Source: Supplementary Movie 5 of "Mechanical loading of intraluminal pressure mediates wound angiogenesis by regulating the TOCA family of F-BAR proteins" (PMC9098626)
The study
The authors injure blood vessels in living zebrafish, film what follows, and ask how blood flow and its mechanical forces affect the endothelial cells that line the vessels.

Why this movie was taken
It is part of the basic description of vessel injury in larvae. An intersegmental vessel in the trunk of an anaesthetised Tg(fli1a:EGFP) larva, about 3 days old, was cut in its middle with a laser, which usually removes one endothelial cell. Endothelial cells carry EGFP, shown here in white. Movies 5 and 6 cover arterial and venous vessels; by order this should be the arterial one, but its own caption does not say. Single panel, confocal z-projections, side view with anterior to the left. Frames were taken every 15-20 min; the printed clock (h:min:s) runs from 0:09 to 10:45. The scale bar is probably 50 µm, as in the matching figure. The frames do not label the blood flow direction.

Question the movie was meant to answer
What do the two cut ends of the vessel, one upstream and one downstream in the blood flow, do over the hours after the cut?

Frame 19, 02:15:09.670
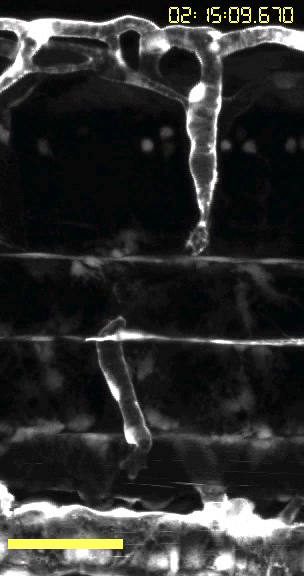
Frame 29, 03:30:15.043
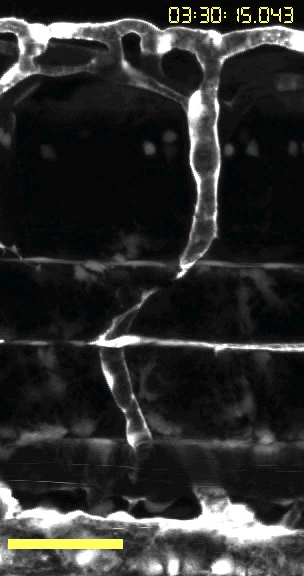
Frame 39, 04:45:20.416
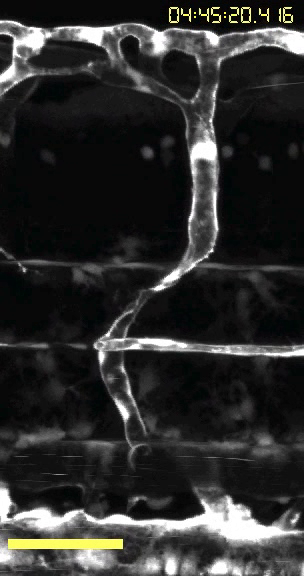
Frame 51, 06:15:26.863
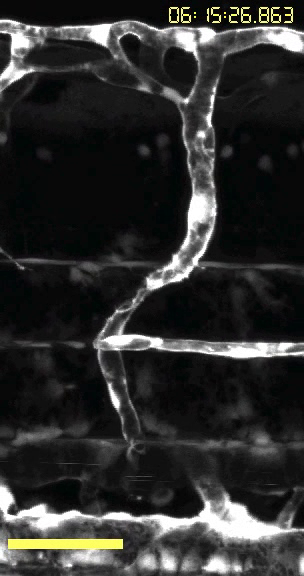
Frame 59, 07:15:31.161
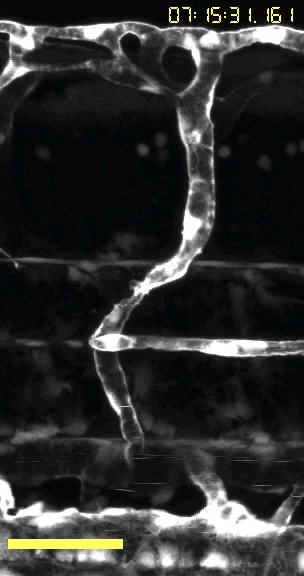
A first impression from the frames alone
A rounded endothelial cell travels down the tube like a plug, and the tube beyond it stays wide while the part behind narrows. Seen: from 3:30 to 4:45 the bright cell body leaves the side wall, rounds up and spans the tube. The segment between it and the branch point narrows and gains cross-strands by 4:15-5:00. The segment between it and the join stays broad until 4:45, narrows around 5:00-5:30, and is broad almost to the tip by 5:45-6:00. Established: endothelial cells can migrate and rearrange within vessel walls. Inference: the cell may isolate a fluid-filled distal compartment, and its movement could displace that fluid toward the tip. Dorsal advance would then not need continuous inflow from the anastomotic vessel. A projection cannot show whether the cell truly blocks the lumen.

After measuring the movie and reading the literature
A vessel-lining cell crosses and migrates down a stump
While a cut zebrafish vessel regrows, one bright lining cell moves toward the cut end and for a time looks as wide as the tube, but it has not been shown to block the tube, and the tube's width does not change as it should if the cell were pushing fluid ahead.

First, what is missing. Whether the cell blocks the tube needs cross-sections or a tracer passing it; neither can be had from these projected movies. Whether it pushes fluid ahead could be tested only through tube width, and that test came out negative in a second vessel and mixed in this one.

After the cut, the dorsal stump, downstream in the former flow, grows toward the ventral one. One bright cell in it leaves the side wall at about 3:30-3:45 and moves some 47 µm toward the tip by 6:15, roughly 17 µm/h. Its bright body then fills 67-83% of the projected width. That does not prove spanning: the body is clipped, a wall line persists beside it at 3:45-4:15, and in the venous Movie 6 a seemingly wall-bound body scores up to 0.76.

The tube behind narrows by only about 10% and recovers; strands there are probably the cell's tail (inference). The tube ahead widens from 8.7 to 13.5 µm at a fixed place, about 70% of it by the time the cell first looks tube-wide. The paper shows that downstream stumps taper to the tip (Fig. 3e), so a fixed place should widen as the tip moves on. Measured from the moving tip, width 35-50 pixels back is unchanged from f29 to f39. Further back, at 50-100 pixels, it still rises by 1.8-2.7 µm; this goes against my reading and is what keeps a brief seal possible. The tube ahead then shrinks to 10.3 µm while the cell moves only 5 µm, and re-expands. The join is marked in the 5.2 hpi image, about 4:48 on this clock, so drainage and renewed flow could explain both; flow was not imaged.

In Movie 20 a similar cell travels tipward, but the tube just ahead stays at 27-31 pixels. So tipward travel of a tube-wide-looking body is seen in 2 of 3 readable vessels (2 of 2 arterial), and widening ahead in 0 of 1 other vessel.

The paper already concludes from tracers that blood does not flow into these stumps, and shows their cells facing the growing end. It does not, in the parts opened, describe this cell. The nearest other paper opened has dividing cells constricting the lumen; the authors saw no division in 28 larvae.

Best reading: ordinary migration of a thick-bodied wall cell. A fluid-displacing plug is not supported, though a brief closure before the join is not excluded.

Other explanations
1. Sealing plug that pushes fluid tipward, about 10%. For: apparent full width; the 1.8-2.7 µm rise 50-100 px from the tip in f31-39; the slight narrowing behind at f31-35; tracers enter only the base of downstream stumps, and in Movie 7 tracer falls from 129 to about 30 near thick endothelium, with background about 20, then is about 40 further down. Against: 0 of 1 widening ahead in Movie 20; most widening before spanning; f39-43 distal width falls 13.5 to 10.3 µm and estimated volume 5,265 to 3,133 µm3 while the body moves only 11 px; body against width, f31-53, rho 0.31, p 0.32. The rho of 0.98 for f25-39 is for the plug on its face, but is two rising time trends. Drainage through the new join could explain the f39-43 loss, so an earlier seal is not excluded.

2. Partial obstruction with no hydraulic role, about 10%: fits all data, untested.

3. Mitotic rounding, about 3%: over 2 h of travel and no resolved division; the paper saw no division in repaired larval ISVs, n = 28.

4. Blood cell or debris, about 2%: the body is continuous with a wall cell at f25-31.

Separate from these: full spanning may itself be an effect of projection and clipping, about 50%.

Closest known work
Nearest opened: PMC9098626 (source; passages and figures): downstream stumps elongate, are front-polarised and get little tracer. Left as new: only the description of one travelling cell whose body looks as wide as the tube, seen in 2 vessels.
PMC4610218 (opened passages): dividing endothelial cells in zebrafish ISVs/DLAV round up and constrict or displace the lumen; differs, being mitosis in development without long travel.
PMC3795766 (opened passages): lumen collapse, rearrangement and endothelial migration in a pruning vessel; differs because the vessel regresses.
PMC11841990 (opened passages): aquaporin-driven water inflow and hydrostatic pressure help tip cells migrate; pressure is within cells, not trapped luminal fluid.
Abstract only: PMC4401649, lumen collapse in pruning; PMC6294260, upstream endothelial migration in ISVs under venous flow.

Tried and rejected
Body position against width as evidence for a piston: early correlation is two rising trends, later one not significant. First width map contaminated by bright muscle spots; replaced. Thresholds 60 and 80 lose one wall of the hollow tube in some frames; threshold 45 used. Fill fraction as a test of spanning: rejected as non-specific after Movie 6 gave 0.76. Distal volume assumes a circular section and omits the oblique tip. Tip position before f25 is unreliable: it jumps from y 236 to 264 between f17 and f19, when thin tip pieces join. Movie 20 values at y 200-220 affected by debris, not used. My earlier statement that Movie 6 bodies simply stay on one wall rested on eye inspection and is now qualified.

